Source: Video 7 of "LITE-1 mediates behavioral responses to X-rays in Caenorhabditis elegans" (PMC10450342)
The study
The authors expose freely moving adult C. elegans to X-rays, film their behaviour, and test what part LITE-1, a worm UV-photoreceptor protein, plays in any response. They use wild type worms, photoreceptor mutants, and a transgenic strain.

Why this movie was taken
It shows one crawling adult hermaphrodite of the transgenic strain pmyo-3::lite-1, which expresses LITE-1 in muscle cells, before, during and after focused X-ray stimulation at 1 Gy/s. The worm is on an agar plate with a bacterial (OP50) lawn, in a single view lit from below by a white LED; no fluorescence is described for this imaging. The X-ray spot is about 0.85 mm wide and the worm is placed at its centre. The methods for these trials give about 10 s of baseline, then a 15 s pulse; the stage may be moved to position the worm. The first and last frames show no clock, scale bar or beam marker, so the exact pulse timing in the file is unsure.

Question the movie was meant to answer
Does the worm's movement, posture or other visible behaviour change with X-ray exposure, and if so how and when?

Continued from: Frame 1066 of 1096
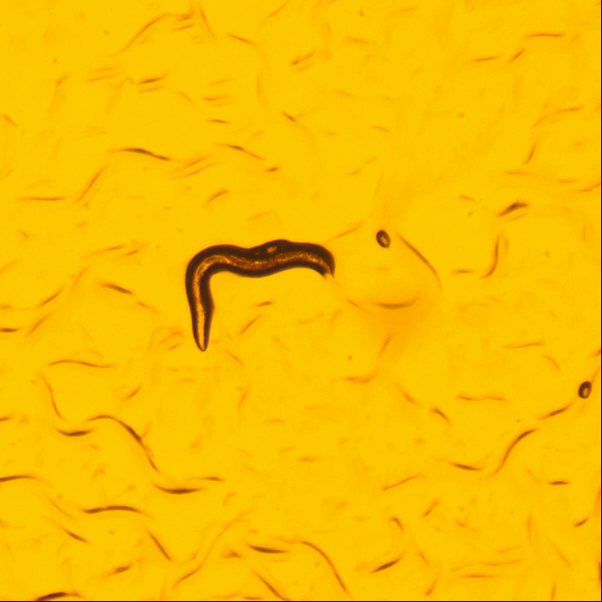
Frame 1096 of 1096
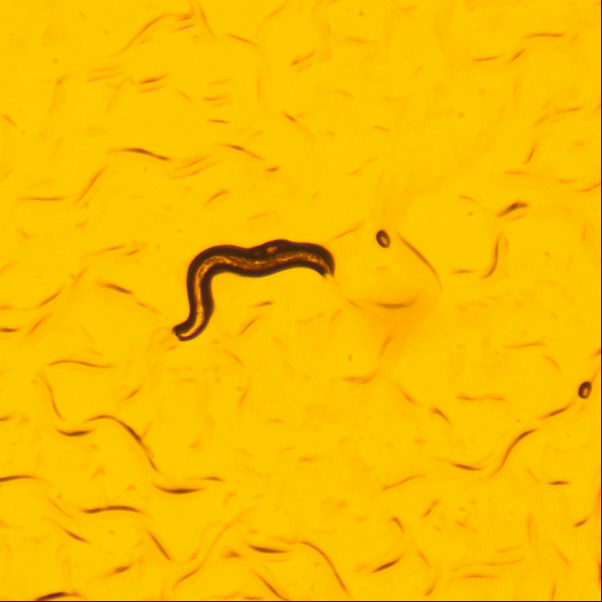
The worm ends the movie about seventeen seconds after the pulse with its head still under neural control but without having resumed crawling. Its head swings ventrally to a marked hook in roughly half a second and then holds there, so ventral head muscle shortens while the dorsal side yields. With the dorsal neck bend behind it, the front again carries opposite bends. Neither bend moves rearward, however: the egg-bearing midbody and rear stay fixed, and no egg is clearly added.

The body is still about 16% shorter than before the pulse, so recovery is slow. Across the movie, egg release and lasting shortening of the body that began during the pulse fit partial excitation of *myo-3*-expressing muscle through LITE-1, without complete paralysis. The worm was already mostly parked beforehand, so its stillness counts for little. One animal cannot exclude a spontaneous egg-laying bout or a sensory response; repeated trials with unexposed transgenic worms and worms lacking muscle LITE-1 would be needed.

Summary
The worm crawls when motor neurons alternately contract dorsal and ventral body wall muscle, sending bends along a pressurised body. This strain also expresses LITE-1 in *myo-3* muscle, including the vulval and uterine muscles. Taking the pulse as 15 s, the movie runs at about 26 frames per second.

During the 10 s baseline the worm crept forward, then parked and searched with its head, with one backward jerk at about 6.5 s that it recovered from; body length stayed within a few percent. About 3 s into the pulse it backed up briefly. From about 4 s it shortened, by 7–8% before the first presumed egg appeared at about 6 s, and by about 13% at 8–9 s. A second egg was probably out by 11 s and perhaps another by 12 s. At about 13 s a last quick step brought the loss to about 17%. The worm meanwhile crept slowly forward.

After the pulse the head and neck kept bending both ways, but no wave passed the midbody. Seventeen seconds later the body was still about 16% shorter than before the pulse.

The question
The movie answers largely yes for this animal. Behaviour changed during exposure: the body shortened (from about frame 375, mostly by 481, with a further step near 595, persisting to 1096) and presumed eggs appeared (frames 413–541, perhaps another at 577). None of this was present at frame 259. The changes fit partial excitation of *myo-3* muscle through LITE-1. In a companion movie (Video 3), a *lite-1* mutant kept its body length within about 3% through its pulse. In other work, worms with muscle LITE-1 exposed to a chemical activator shortened by about 15% and ejected eggs within ten seconds (PMC13419714). The worm here was not fully paralysed, because its head bent both ways throughout.

The effect on crawling is unclear because the worm was already parked, and the backing up before frame 400 resembles the baseline jerk. One animal cannot show that X-rays or LITE-1 caused the changes. A spontaneous egg-laying bout or a sensory response could contribute, and a tucked tail could exaggerate the shortening. The rear end looked blunt in baseline too, so its shape is not evidence.

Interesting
1. The head kept bending while the trunk stayed short. During the pulse, body landmarks suggest that the front shortened less than the midbody and rear. LITE-1 levels or dose may differ along the body, or head motor neurons may override weak muscle excitation. I am confident that the head stayed mobile, less so of the regional difference, and not of the cause. Muscle calcium imaging and a LITE-1 reporter, with the beam aimed at head or tail, could test this.

2. The shortening outlasted the beam by at least 17 s. Calcium may be cleared slowly, LITE-1 may stay active, or muscle may be damaged. Lingering peroxide seems less likely to sustain it, since hydrogen peroxide inhibits LITE-1 (PMC7755287). Confidence in the shortening is good, in its cause low. Longer recordings, several doses and muscle calcium imaging would help.

3. The body began to shorten before the first presumed egg appeared. Body wall contraction may squeeze eggs out, or LITE-1 in egg-laying muscle may act directly. In other work, activating the VC egg-laying neurons also halts and shortens worms (PMC5142809), so part of the shortening could belong to egg laying itself. Confidence is low with one animal. Egg timing could be compared in unexposed worms, in worms lacking HSN or VC, and in strains expressing LITE-1 only in vulval or only in body wall muscle.

